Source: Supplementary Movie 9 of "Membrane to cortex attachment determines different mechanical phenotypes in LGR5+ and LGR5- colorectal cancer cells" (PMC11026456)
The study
The authors use patient-derived colorectal cancer organoids in which tdTomato is knocked in at the LGR5 gene, so that LGR5+ cancer stem cells are red. They compare the mechanical behaviour of cells and multicellular clusters with different LGR5 levels.

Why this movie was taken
It belongs to an assay of how tumour clusters interact with endothelium, a step relevant to leaving blood vessels. Human umbilical vein endothelial cells (HUVEC, green) were grown to a monolayer on a collagen I-coated 3 kPa polyacrylamide gel, and organoid clusters were seeded on top. This cluster is in the medium LGR5 group (LGR5med); companion movies show low and high groups. LGR5+ cells are red, LGR5- tumour cells are unlabelled; the grey image appears to be transmitted light (phase contrast). No drug treatment is stated. Single panel; imaging began 1 h after seeding, one frame every 40 min for 14 h; the printed clock starts at 00:00 hr. No scale bar is visible.

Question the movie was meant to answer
How do the tumour cluster and the endothelial monolayer around and beneath it behave over time after seeding?

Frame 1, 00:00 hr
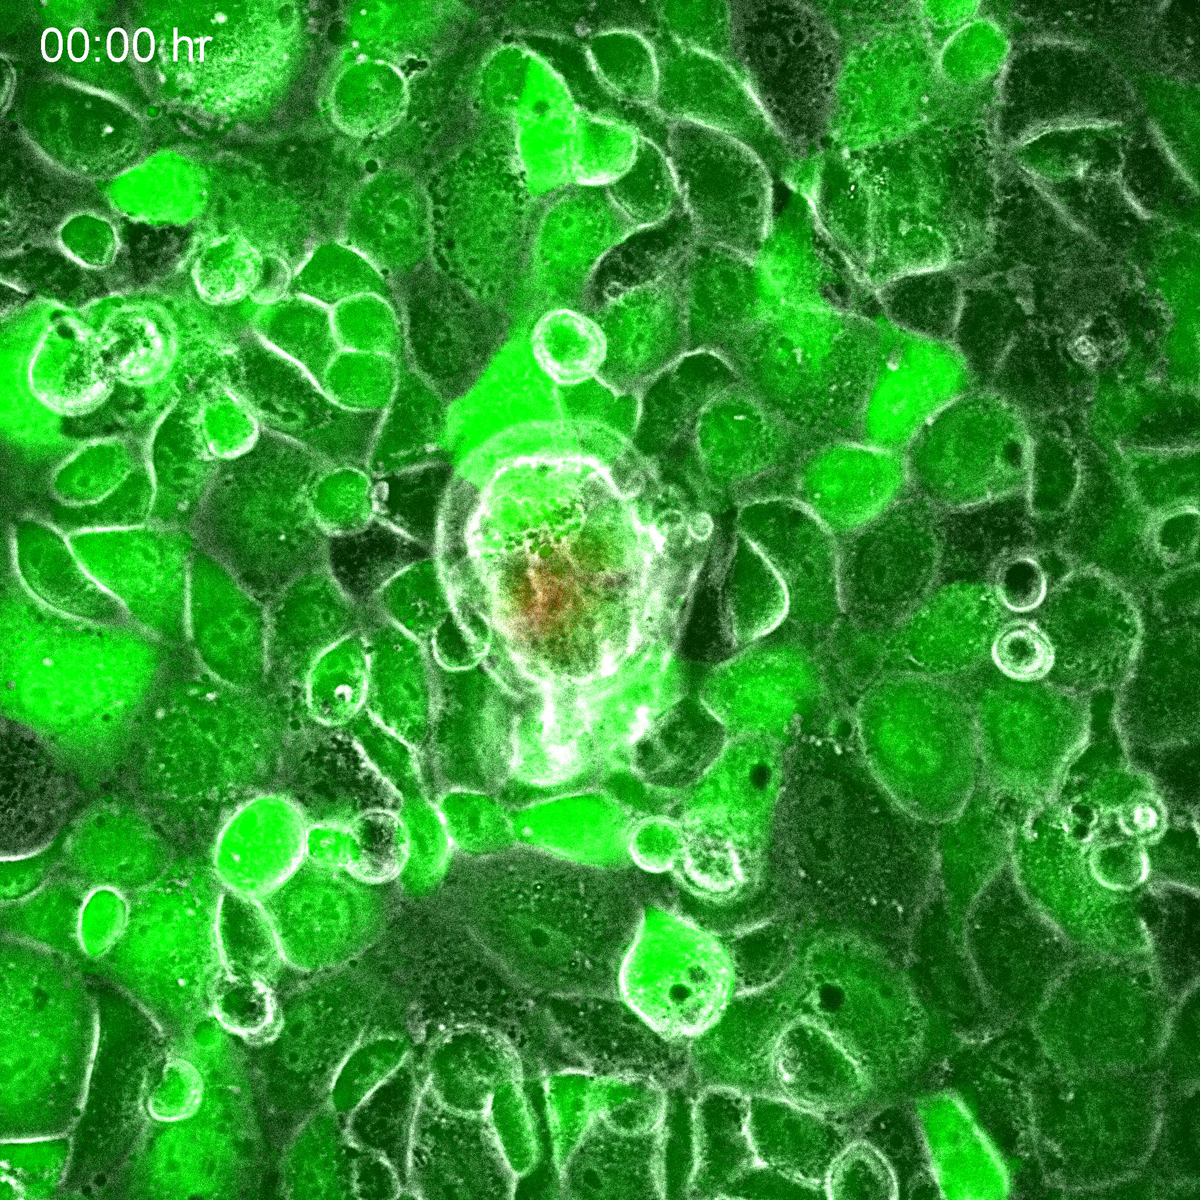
The system is a model of a tumour cluster meeting a vessel lining. The HUVECs form a largely continuous sheet on soft collagen-coated gel; in endothelium generally, VE-cadherin junctions tied to contractile actin hold neighbours together, while integrins anchor cells to the matrix. A carcinoma cluster is held together by its own cell-cell adhesions and cortical tension. To cross such a sheet, it must adhere to the endothelial cells, loosen or push apart their junctions and grip the matrix below. The assay asks whether this LGR5med cluster stays a compact ball or spreads and opens the sheet.

One hour after seeding, the cluster is still compact and thick, with a smooth rounded outline and a strong phase halo, so cohesion within it probably still outweighs adhesion to what lies below. LGR5-tdTomato is concentrated in part of its interior, consistent with a mixture of LGR5+ and unlabelled LGR5- cells. HUVEC signal overlapping the cluster probably comes from endothelial cells beneath it, suggesting the sheet there has not been cleared. HUVEC brightness varies widely from cell to cell, so the dark patches beside the cluster could be dim cells or small gaps. Scattered round, refractile cells are probably poorly attached, dying or dividing.

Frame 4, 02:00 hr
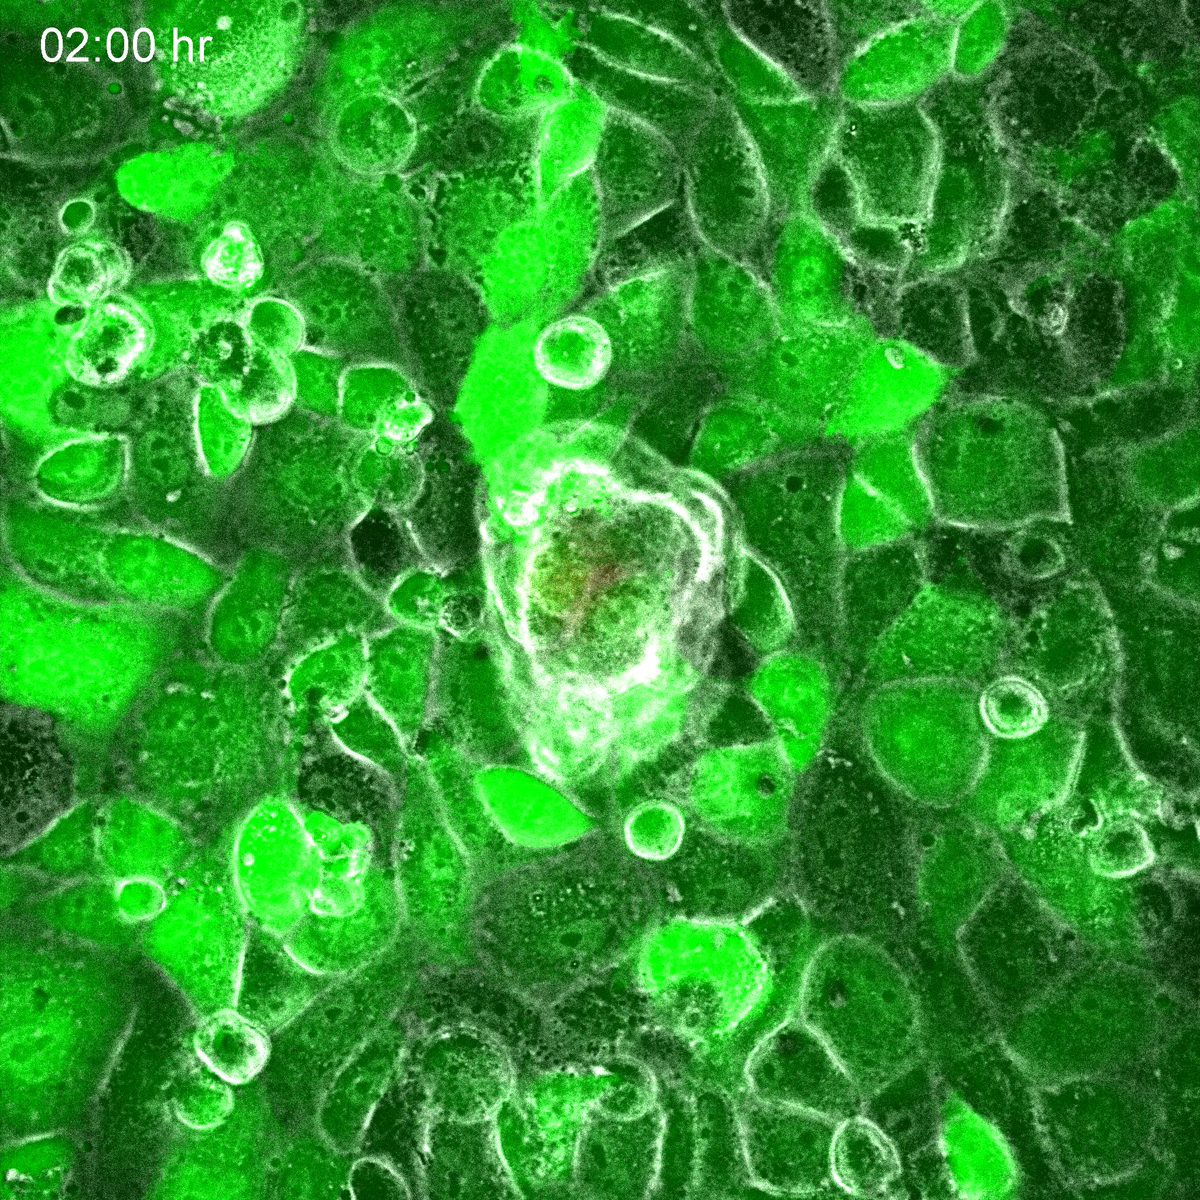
The cluster is beginning to engage the endothelium by reshaping, not yet by spreading far. Its smooth dome persists through 00:40; by 01:20 the outline has become angular, and by 02:00 it is irregular, with a thin grey margin reaching over part of the dark patch on one flank. This margin is probably tumour cells flattening as adhesion and actin-driven protrusion start to compete with cortical tension. The thick core and bright halo remain and the overall footprint barely grows, so cohesion still dominates.

HUVECs shift and change shape around the cluster, including a bright neighbour that narrows, yet they stay closely packed against it. Their signal still overlaps the cluster, giving no clear sign that the sheet has opened. Similar rearrangement farther away suggests much of this motion is ordinary monolayer turnover.

LGR5-tdTomato looks weaker by 02:00, but tdTomato is a long-lived protein, so cell rearrangement, focus or bleaching is likelier than rapid loss of LGR5 expression.

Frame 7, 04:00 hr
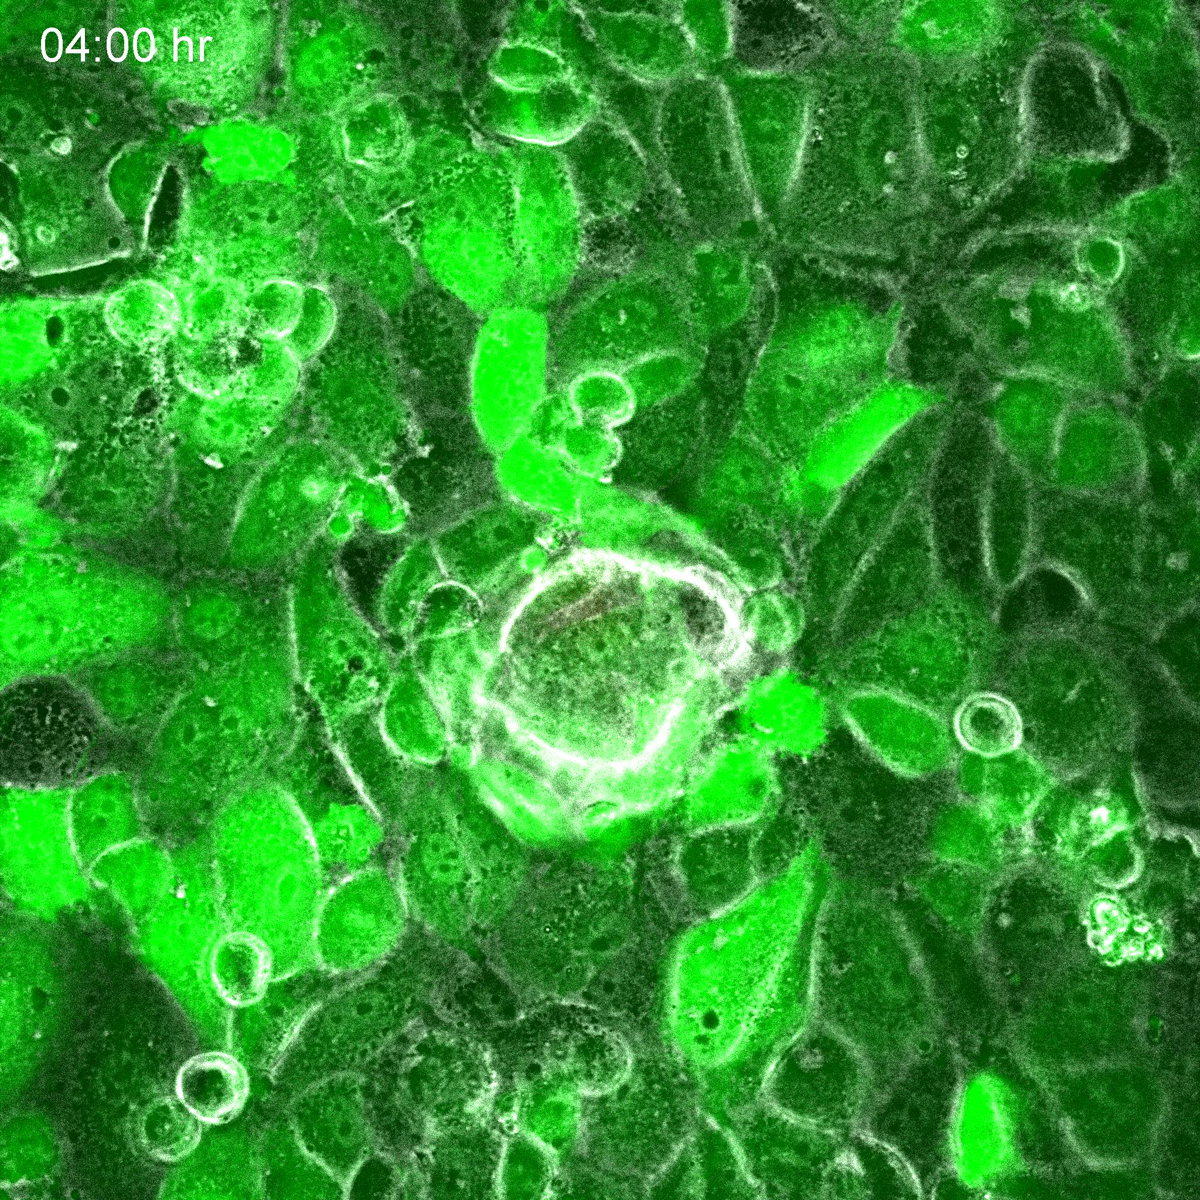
The cluster has drawn back into a rounded dome instead of pressing its early spreading forward, so cohesion and cortical tension probably still outweigh spreading forces. The lobe trailing from it at 02:00 is gone by 02:40, and the thick core then broadens and shifts about a third of its width through the sheet, suggesting weak or renewable attachments.

Around it, HUVECs form a wide collar: neighbours curve along its edge, and the bright cell touching it stretches around the rim by 04:00. Endothelial cells are probably accommodating or partly wrapping it, though thin tumour cells overlapping HUVECs could contribute. A HUVEC-poor patch on one flank is largest around 03:20 and smaller by 04:00, so no lasting opening is evident. Nearby, one rounded cell becomes a pair, probably by division.

LGR5-tdTomato strengthens at 02:40, then weakens again by 04:00; that recovery argues against bleaching alone and favours focus or cell rearrangement.

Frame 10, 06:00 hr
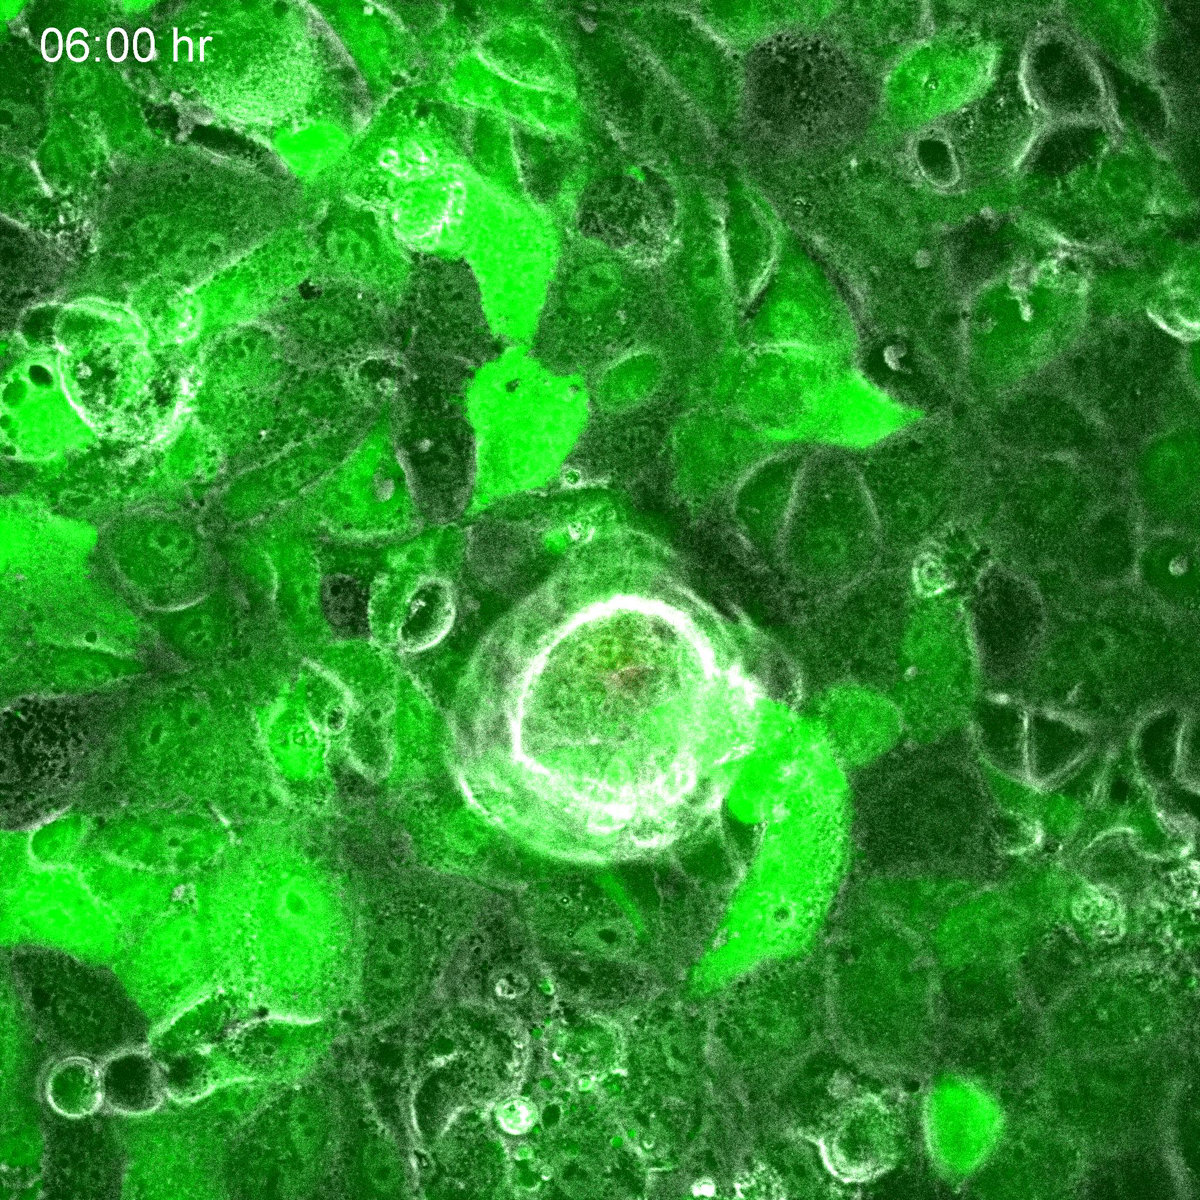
The cluster continues to round up, and the endothelium around it is reorganizing instead of opening. The thick core becomes narrower and more circular by 05:20 and stays that way at 06:00, consistent with cortical tension and cell-cell adhesion minimizing its exposed surface. The surrounding collar, patchy with recognizable cells at 04:00, becomes a smoother concentric ring without spreading outward. Its HUVEC signal suggests endothelial cells packed or curved around the base, though flattened tumour cells may contribute.

Contacts with individual HUVECs turn over. The bright neighbour that had stretched around the rim retracts by 05:20, so that wrapping was transient. On the opposite flank, bright HUVECs come into contact with the cluster, and by 06:00 their signal overlaps the core where the halo is interrupted. They are probably sliding beneath or climbing onto it; this projected view cannot say which. A dark gap there at 04:40 is largely covered by 05:20, arguing against a sustained breach. LGR5-tdTomato persists as a weak patch in the core.

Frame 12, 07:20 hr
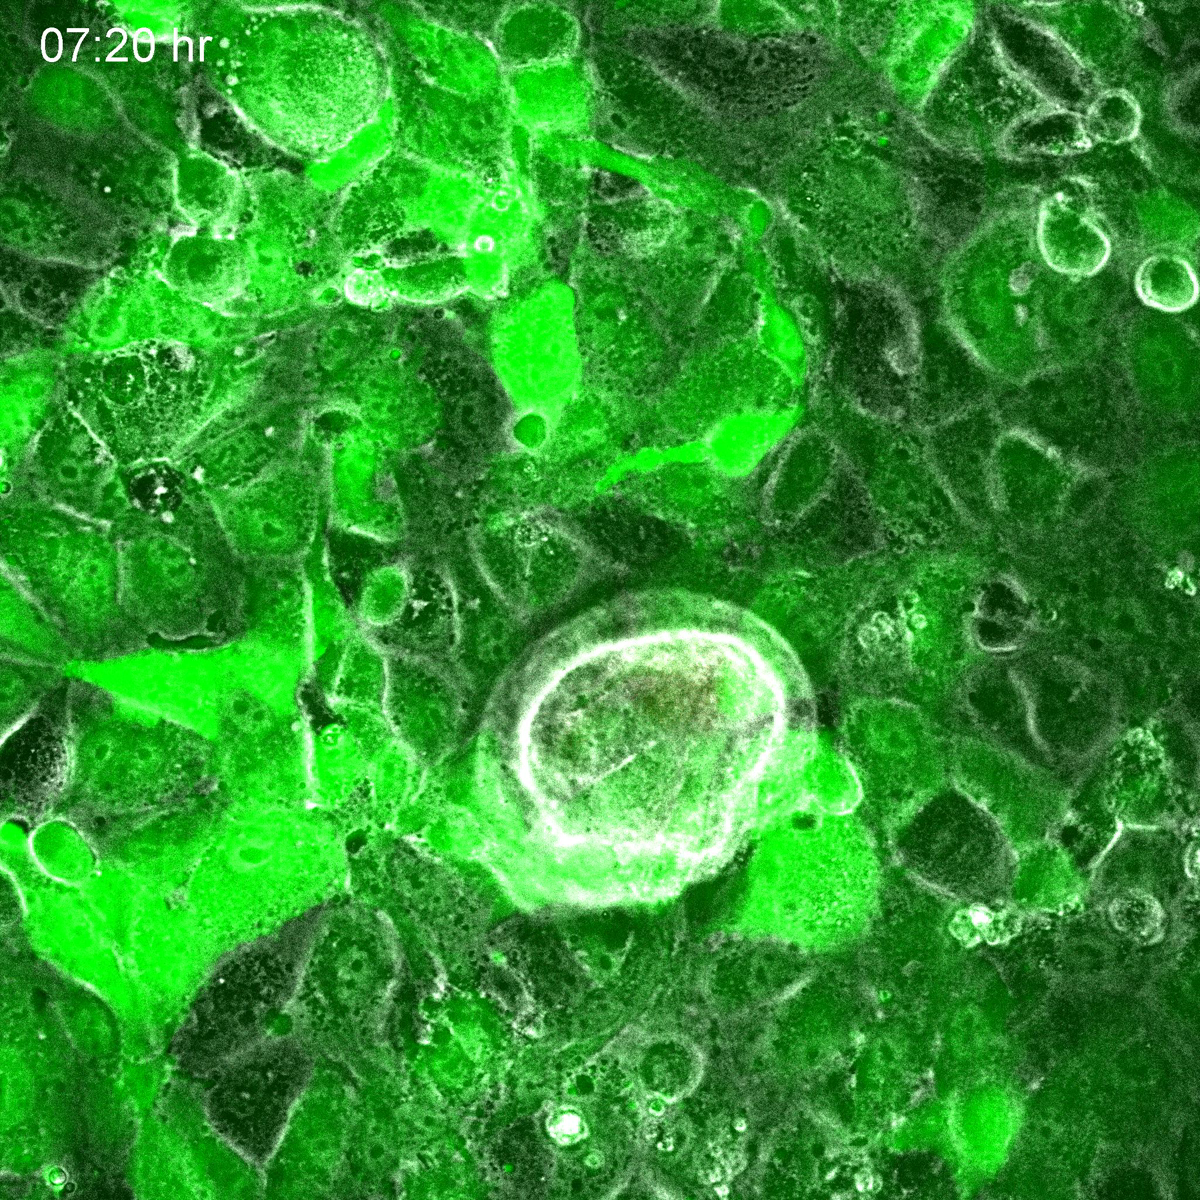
The rounded state was not an endpoint: the cluster relaxes into a broader, oval dome while shifting slightly through the sheet, without enlarging its overall footprint. The thick core widens gradually at 06:40 and 07:20 as the collar narrows on one side, so tumour cells are probably redistributing within the cluster, with some flattening possible, rather than invading outward. Cohesion still holds it together.

The endothelium remains closely applied to it. The HUVEC signal that overlapped one flank becomes a curved band by 06:40, and by 07:20 a strong crescent lies along the adjoining base, with a tapered extension into the sheet. This strengthens the case that endothelial cells form much of the collar there, probably bent around or tucked beneath the cluster. The elongated bright HUVEC shortens, then broadens beside it, while HUVECs farther away also stretch and rearrange. Only a narrow dark cleft persists at the base, so no broad breach has opened. LGR5-tdTomato remains faint, within the core.

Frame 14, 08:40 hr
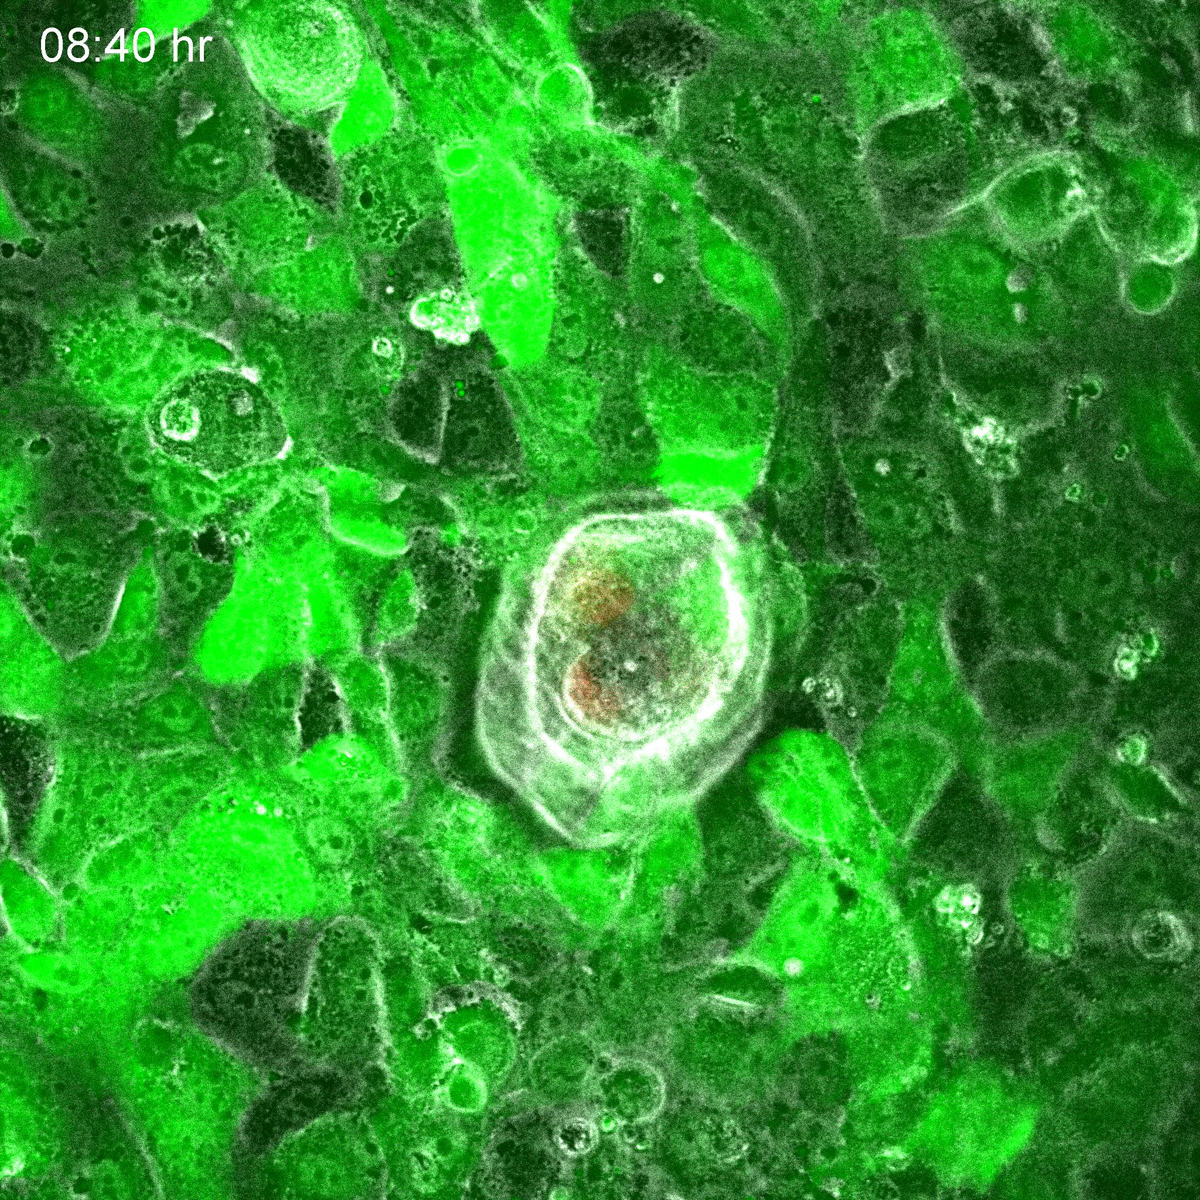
The cluster has probably begun to breach the endothelium beneath itself, and it now swings around that spot instead of simply moving over the sheet. At 07:20 individual HUVECs could still be made out under the whole core. At 08:00 a small area beneath it lacks HUVEC signal, and by 08:40 this area roughly doubles, to about a fifth of the core. In the same frames LGR5-tdTomato changes from a diffuse glow into sharp-edged patches, the brightest at 08:00 overlapping the new opening. LGR5+ cells have therefore probably come down into the plane of the HUVECs, as expected if tumour cells push between them toward the gel; a very dim HUVEC there is the main alternative.

Between 08:00 and 08:40 the core shifts by roughly a third of its width and turns by nearly a right angle. Two strong tdTomato patches and a faint third keep their arrangement through the turn, so the cluster rotates largely as a body. The opening hardly moves, so the cells within it may anchor the cluster.

On the trailing side a thin, folded skirt extends past the core, probably including flattened tumour cells. The HUVEC crescent there is largely gone by 08:00, and a bright HUVEC meets the advancing side. HUVECs cover the vacated ground, so the sheet stays closed outside the cluster.

